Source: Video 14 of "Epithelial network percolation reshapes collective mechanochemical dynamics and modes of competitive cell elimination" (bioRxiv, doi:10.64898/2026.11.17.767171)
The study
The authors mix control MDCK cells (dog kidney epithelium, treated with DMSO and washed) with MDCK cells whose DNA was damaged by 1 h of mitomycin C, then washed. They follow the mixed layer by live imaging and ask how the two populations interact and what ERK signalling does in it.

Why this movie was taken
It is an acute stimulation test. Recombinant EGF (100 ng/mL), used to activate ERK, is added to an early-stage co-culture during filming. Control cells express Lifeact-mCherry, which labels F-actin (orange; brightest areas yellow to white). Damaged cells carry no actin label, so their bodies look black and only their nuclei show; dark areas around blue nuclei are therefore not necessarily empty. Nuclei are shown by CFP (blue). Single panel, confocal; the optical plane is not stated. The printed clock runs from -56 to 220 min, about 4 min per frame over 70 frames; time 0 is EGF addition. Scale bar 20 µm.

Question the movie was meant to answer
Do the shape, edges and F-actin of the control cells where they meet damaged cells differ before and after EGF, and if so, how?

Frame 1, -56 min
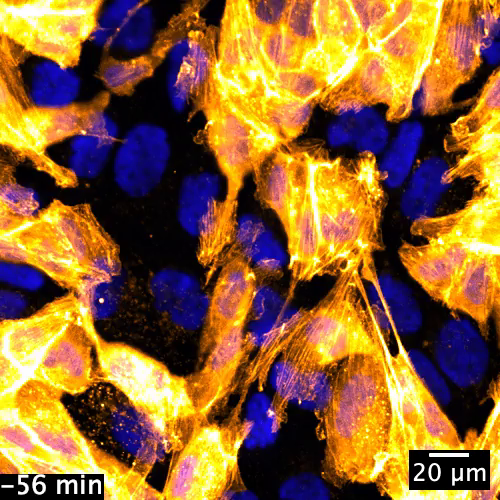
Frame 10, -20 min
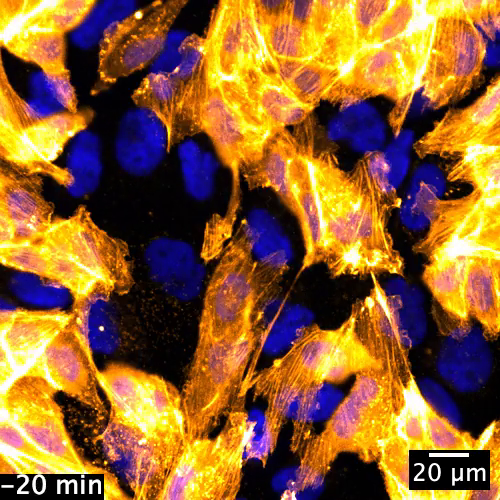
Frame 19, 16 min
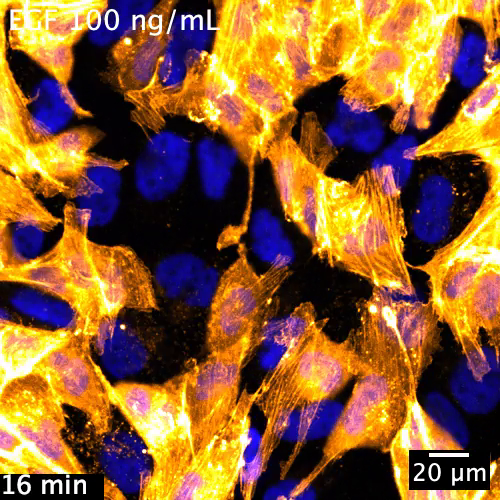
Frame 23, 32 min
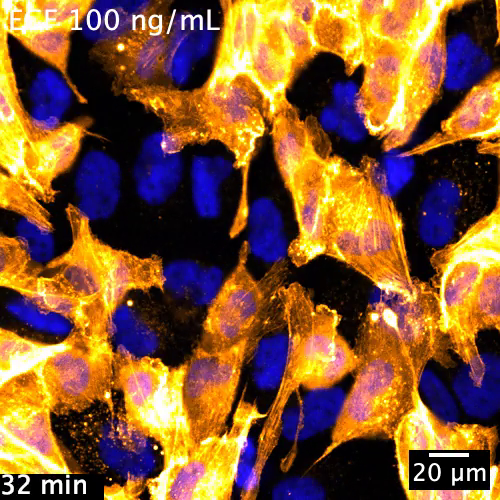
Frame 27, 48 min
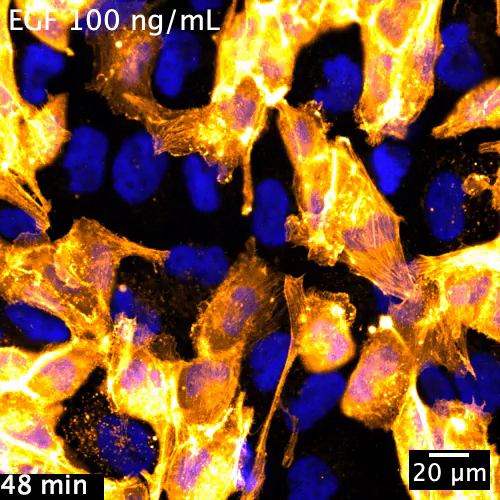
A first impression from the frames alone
Lifeact specks appear to travel with a damaged cell rather than mark a fixed trail. Seen: a cloud of fine specks and one bright dot lie in the unlabelled area from the first frame. Both seem roughly fixed before EGF, then appear to move upward with the dark territory and its nucleus between about 20 and 84 min. The nearby enclosed damaged nucleus at lower left does not make the same shift. Specks left on the substrate should stay put, whereas internalised or surface-bound material should move with the damaged cell. Known: mCherry resists lysosomal degradation and can mark engulfed material. Inference: damaged cells may take up or carry control-cell fragments (trogocytosis or retraction-fibre uptake). This could separate the two origins left open in the summary. Dot identity is not certain across all frames.

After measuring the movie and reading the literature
Red specks move with some damaged cells
Fine red specks inside some supposedly unlabelled DNA-damaged cells moved away with the cell rather than staying on the dish in the two cells followed closely, but where the specks came from is untested, and a figure in the same paper shows similar red particles among unlabelled healthy cells when the label is swapped.

Origin first: no test of where the specks come from could be run, and none of the movies contains the needed controls. What can be tested is whether they stay on the dish or go with the cell.

Only healthy cells should carry red Lifeact-mCherry here, yet some damaged cells hold fine red specks: 7 of 20 damaged-nucleus tracks in this movie and 10 of 16 in Video 13 were loaded, 10 of 20 and 2 of 16 nearly empty.

In the cell picked by the first reader, the large dot and the nucleus moved about 56 um by the same vector between frames 20 and 38, with sampled image drift within 5 px. The place where the cell arrived held 0-3.5 specks per 1000 um2 until frame 33 and 21-25 afterwards. A cell in Video 13 emptied its old place (36-49 to 0.5-2.4) and filled its new one (0-5 to 18-35). That is 2 of 2 hand-placed cells. Automatic tracks agree less well: departure sites fell in 5 of 5, arrival sites rose in 3 of 5. Planted fixed specks of matched brightness would have given a frame-to-frame correlation of 0.43, or 0.20 at half brightness; the real value is 0.04. A fixed trail is therefore rejected for this cell.

Two of my own tests did not survive. The broad envelope correlation favours the nucleus even in cells with few specks (15 of 15, against 6 of 11 loaded), and the Video 13 offset was circular. Fine specks do not ride rigidly with the nucleus either (0.08); they reshuffle within 4 min. That suits vesicles, but I could not follow single ones.

The first reader was wrong that the specks were fixed before EGF. Specks precede both EGF here and TPA in Video 13, so neither drug is needed for them.

Uptake of mCherry-bearing debris or vesicles is the simplest account. Speck colour matches specks in labelled cells. With the label swapped, Fig. S4B shows red particles around unlabelled healthy nuclei beside labelled damaged cells. That points to material shed by labelled cells, and away from both damage-specific autofluorescence and a special ability of damaged cells to eat winners. Surface attachment remains open without z.

The paper shows such dots in Figs. S6C and S4B without comment. The nearest work opened, PMC7809201, filmed vesicle uptake between co-cultured epithelial cells; PMC9632905 shows chemotherapy-damaged cells engulfing mCherry neighbours. What remains new is a setting, not a process. The practical point is a caution: red signal in an unlabelled cell is not always a neighbour's protrusion.

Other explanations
1) Fixed trail on the substrate: rejected for these cells; 0.03 for the cluster. A few isolated debris dots elsewhere are not excluded.
2) Autofluorescent lysosomes/lipofuscin of damaged cells, no transfer: 0.17. For: juxtanuclear cap, variation between cells, lipofuscin can fluoresce red (abstracts). Against: same dB/dR in damaged-cell specks (0.29) and labelled-cell specks (0.28), though CFP gain is unknown and video is compressed; similar particles lie around healthy nuclei in Fig. S4B.
3) Material stuck on the surface of the damaged cell and carried along: 0.15; for the single large dot 0.35. Without z it fits the site test equally well.
4) Low Lifeact-mCherry expression or mis-sorted cells: 0.05; no filaments or cortex, and the counterpart is a separate EKAREV-NLS line.
5) Bleed from EKAREV-NLS or its breakdown products: 0.04; nuclear sensor, mCherry excited at 561 nm.
6) Control lamella over or under the cell: real at f24-32, but specks exist before and after.

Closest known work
PMC7809201 (passages opened), nearest: RFP vesicles from breast cancer cells, including pieces of lamellipodia, taken up by adjacent MCF10A epithelial cells in direct co-culture. Same: labelled specks of one population inside the other. Differs: no DNA damage or competition, and uptake was filmed.
PMC9632905 (passages opened): doxorubicin-treated senescent MCF-7 cells engulf whole mCherry-expressing neighbours. Same: DNA-damaged recipient, healthy labelled donor. Differs: whole cells, 3D proof, cancer cells.
PMC7956485 (passages opened): trogocytosis review including non-immune cells.
PMC12365025, PMC11473597, PMC11249248, PMC4931842: search abstracts only, migrasome uptake and lipofuscin.
Left as new: only that such specks sit in, and travel with, damaged MDCK cells in this competition assay.

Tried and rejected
Withdrawn: coarse-envelope correlation, not specific in a check (15 of 15 low-load tracks favour the nucleus, 6 of 11 loaded). Withdrawn: Video 13 cloud-to-nucleus offset, circular because the cloud was sought within 38 px of the nucleus; replaced by the site test. First planted control used over-bright specks; redone at matched and half amplitude. Per-frame block matching: only 4 frames above 4 SD. Site test in automatic tracks: arrival rose in only 3 of 5. Density against distance to control cells: Video 14 11.8, 14.2, 11.3, 4.4 and Video 13 14.1, 10.9, 7.3, 5.3 with increasing distance; confounded by edge glow, repeated cells and unknown contact history. Blue excess 8.8 alone looked like CFP-band emission but labelled-cell specks and a chroma simulation behave similarly. Dot near (155,215) not a reliable fiducial. Automatic nucleus tracking fails under control lamella.

